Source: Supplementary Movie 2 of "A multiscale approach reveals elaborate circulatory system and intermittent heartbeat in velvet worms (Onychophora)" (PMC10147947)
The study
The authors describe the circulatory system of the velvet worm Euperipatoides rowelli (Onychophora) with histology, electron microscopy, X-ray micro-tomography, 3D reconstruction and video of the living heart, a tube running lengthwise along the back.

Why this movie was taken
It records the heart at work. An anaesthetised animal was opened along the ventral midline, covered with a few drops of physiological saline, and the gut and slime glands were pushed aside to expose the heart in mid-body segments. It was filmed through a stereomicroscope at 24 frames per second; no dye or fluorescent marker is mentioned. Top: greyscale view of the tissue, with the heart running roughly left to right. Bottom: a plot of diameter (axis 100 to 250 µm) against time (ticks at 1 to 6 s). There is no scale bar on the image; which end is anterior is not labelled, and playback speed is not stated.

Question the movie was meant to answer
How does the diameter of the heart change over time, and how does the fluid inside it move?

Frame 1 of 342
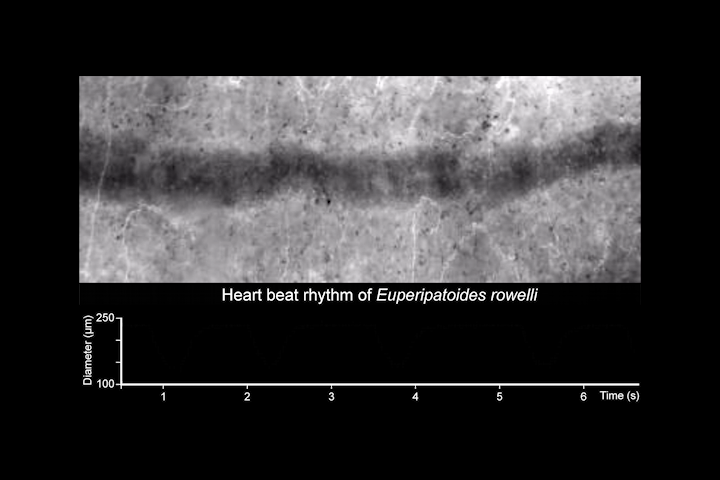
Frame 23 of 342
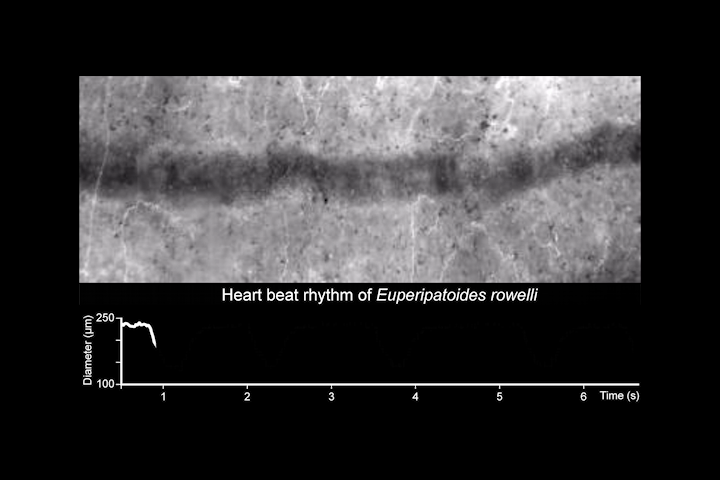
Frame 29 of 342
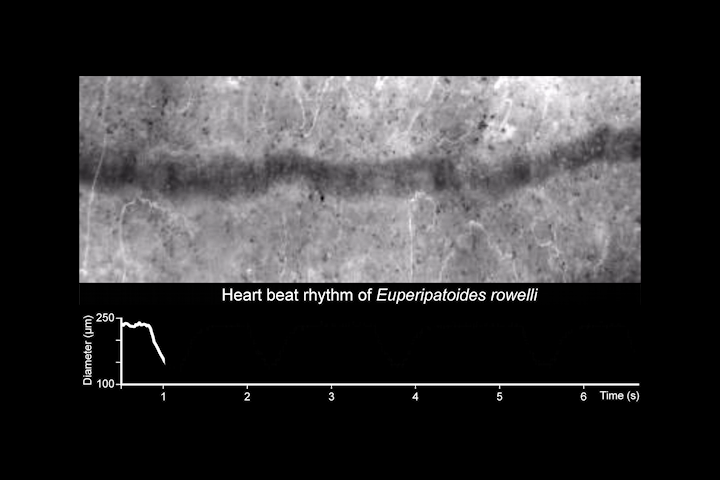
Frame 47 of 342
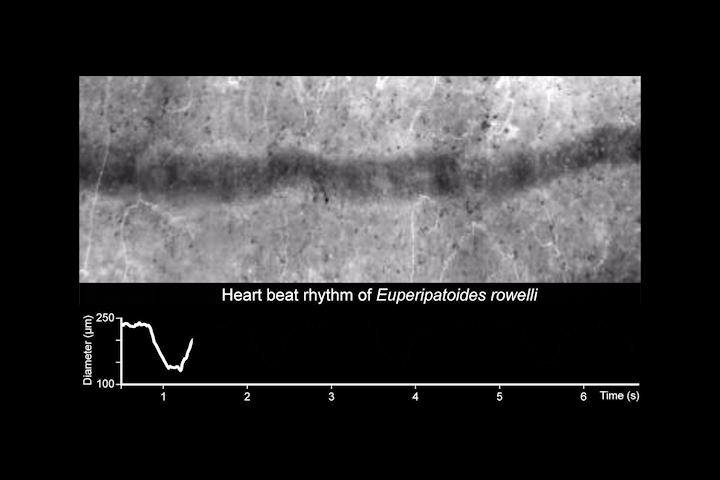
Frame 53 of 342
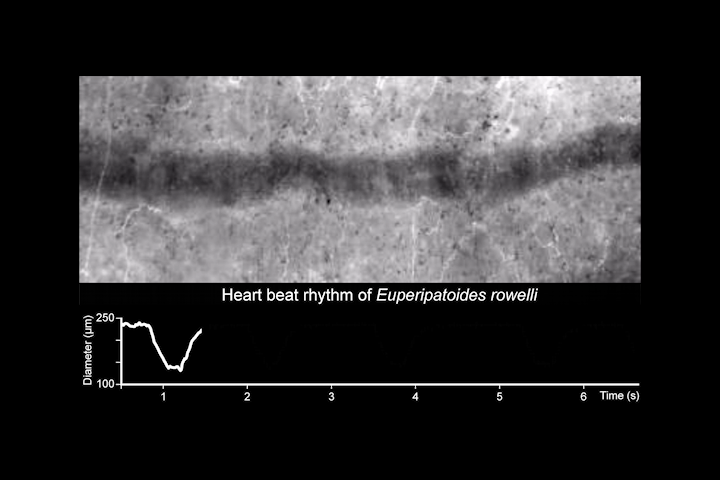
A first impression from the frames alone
Contraction drags the heart margin along the body axis, further than it draws it inward. Seen: in each complete systole the dark speck on the heart margin moves toward the straight end by about 0.15 resting heart widths, but toward the midline by only about half as much. It returns to the same place in every diastole. The neighbouring tracheal thread tilts the same way, most at its heart end. The axial shift grows and reverses in step with the diameter. The notes mention only a slight axial slide. A purely circular muscle should pull inward, so inference: the wall shortens obliquely or helically, longitudinal fibres or the suspension contract too, or this margin is tied to a stiffer segment toward the straight end. An axial stroke could help bias flow, and a single-diameter plot would miss it.

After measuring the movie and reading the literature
Velvet worm heart slides lengthwise at each beat
In two recordings of opened velvet worms, the tissue at the heart slides lengthwise along the body each time the heart squeezes and then slides back, a movement I did not find described in the paper and whose cause is unknown.

A heart that is a simple tube of ring muscle should narrow where it is. In this opened velvet worm the tissue also travels. The dark speck on the lower heart margin moves about 8 pixels along the body and 4 inward in 4 of 4 complete beats, against resting jitter below 0.1 pixel, and returns each time. The first reader's numbers are right there.

The wider map narrows the title. Axial motion exceeds inward motion at only about 28 of 85 upper and 28 of 90 lower margin sites. What is general is the direction: 84 of 85 and 87 of 90 sites slide toward the straight end, typically 5 pixels beside 6 inward. The slide fades away from the heart, to about 1 pixel in one far corner, so it is not merely stage movement. Strain along the heart is small and mixed: the lower margin lengthens, the upper shows none overall and slight shortening in its middle. Local shortening is therefore not a good explanation.

Movie 7, an isolated pinned strip of body wall, shows a lengthwise slide of about 5 pixels in 3 of 3 beats while the body-wall edge stays still. At low power it was barely detectable. One of one testable movie agrees; the number of animals is unknown.

Direction is not settled. Particles drift left, slow, then drift right in diastole, which with the paper's description of flow suggests left is anterior. But contraction onset, if anything, is later on the right (p=0.059), which does not fit a wave coming from a posterior right end.

The cause is untested. A helix would move the margins oppositely, and the paper reports no helical shift. Half-hoop fibres leaning the same way on both sides could shear the floor of the heart beneath its dorsal anchorage; Supplementary Fig. S5g-h shows slanted fibres. Against this, the lean predicts the wrong direction if left is anterior there, the axial-to-inward ratio varies along the heart, and axial motion often leads in time. Drag by hemolymph or uneven anchoring is as likely; specimen tilt is possible.

Fig. 8 plots area only, and I found no lengthwise motion in the passages read. The nearest paper opened concerns carotid arteries, whose walls also move lengthwise for unsettled reasons. What remains new is the measured slide itself, in dissected animals; any benefit to pumping is not shown.

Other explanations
1. Drag or pressure gradient of the moving hemolymph (about 25%). For: slide agrees with the inferred forward flow and returns early. Against: direction unproven; recurs in an isolated strip; no force measured.
2. Uneven end attachment, or pull or lengthening by heart outside the field (about 25%). For: near-uniform slide; lower margin lengthens. Against: recurs in a separately pinned strip, though pinning is itself uneven.
3. Tilted specimen or oblique view turning depth motion into sideways shift (about 10%). For: single view, depth unknown. Against: 25-40 um needs roughly 15-20 degrees of tilt if depth change is about 110 um (estimate); recurs in Movie 7.
4. Helical or longitudinal muscle (about 5%). Against: paper reports no helical shift; margins do not move oppositely; no consistent shortening. For: slight shortening in the middle of the upper margin, about 2 SE.
5. Stage shift, drift or repeated frames as the whole cause (<1%): excluded by spatial decay and the still body-wall edge.
Remainder (about 10%): other causes, including dissection with gut removed and saline.

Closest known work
PMC10147947 (source, opened): same recordings; narrowing, wave and flow only. 
PMC5186790 (opened in part), nearest known: the human carotid wall moves lengthwise at each heartbeat and the driving force is unclear. Same: reversible lengthwise wall motion with each beat. Differs: a passive artery, not a contracting heart tube.
Not opened, abstracts only: PMC11274197 and PMC5534092, vertebrate ventricle shortens lengthwise; PMC7125298, axial stretch of lymphatic vessels; PMC2944847, mosquito heart waves.
What is left as new: the measured lengthwise slide in this velvet worm heart. Ten searches found no such report for an onychophoran; older literature lies outside this collection.

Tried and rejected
Uniform stage shift (rejected: decays with distance). Twisting (rejected: both margins go left). Local shortening as main cause (not supported: strain small and mixed in sign). Wave direction from timing (unresolved; one measure leans against left being anterior). Cross-correlation of lumen flow (locked onto static background; particle tracks used). Systolic particle speed (unreadable). Lumen template matches (mixed still and sliding stripes, not used as evidence). Shift between the panels of Fig. 8a (offset unknown).

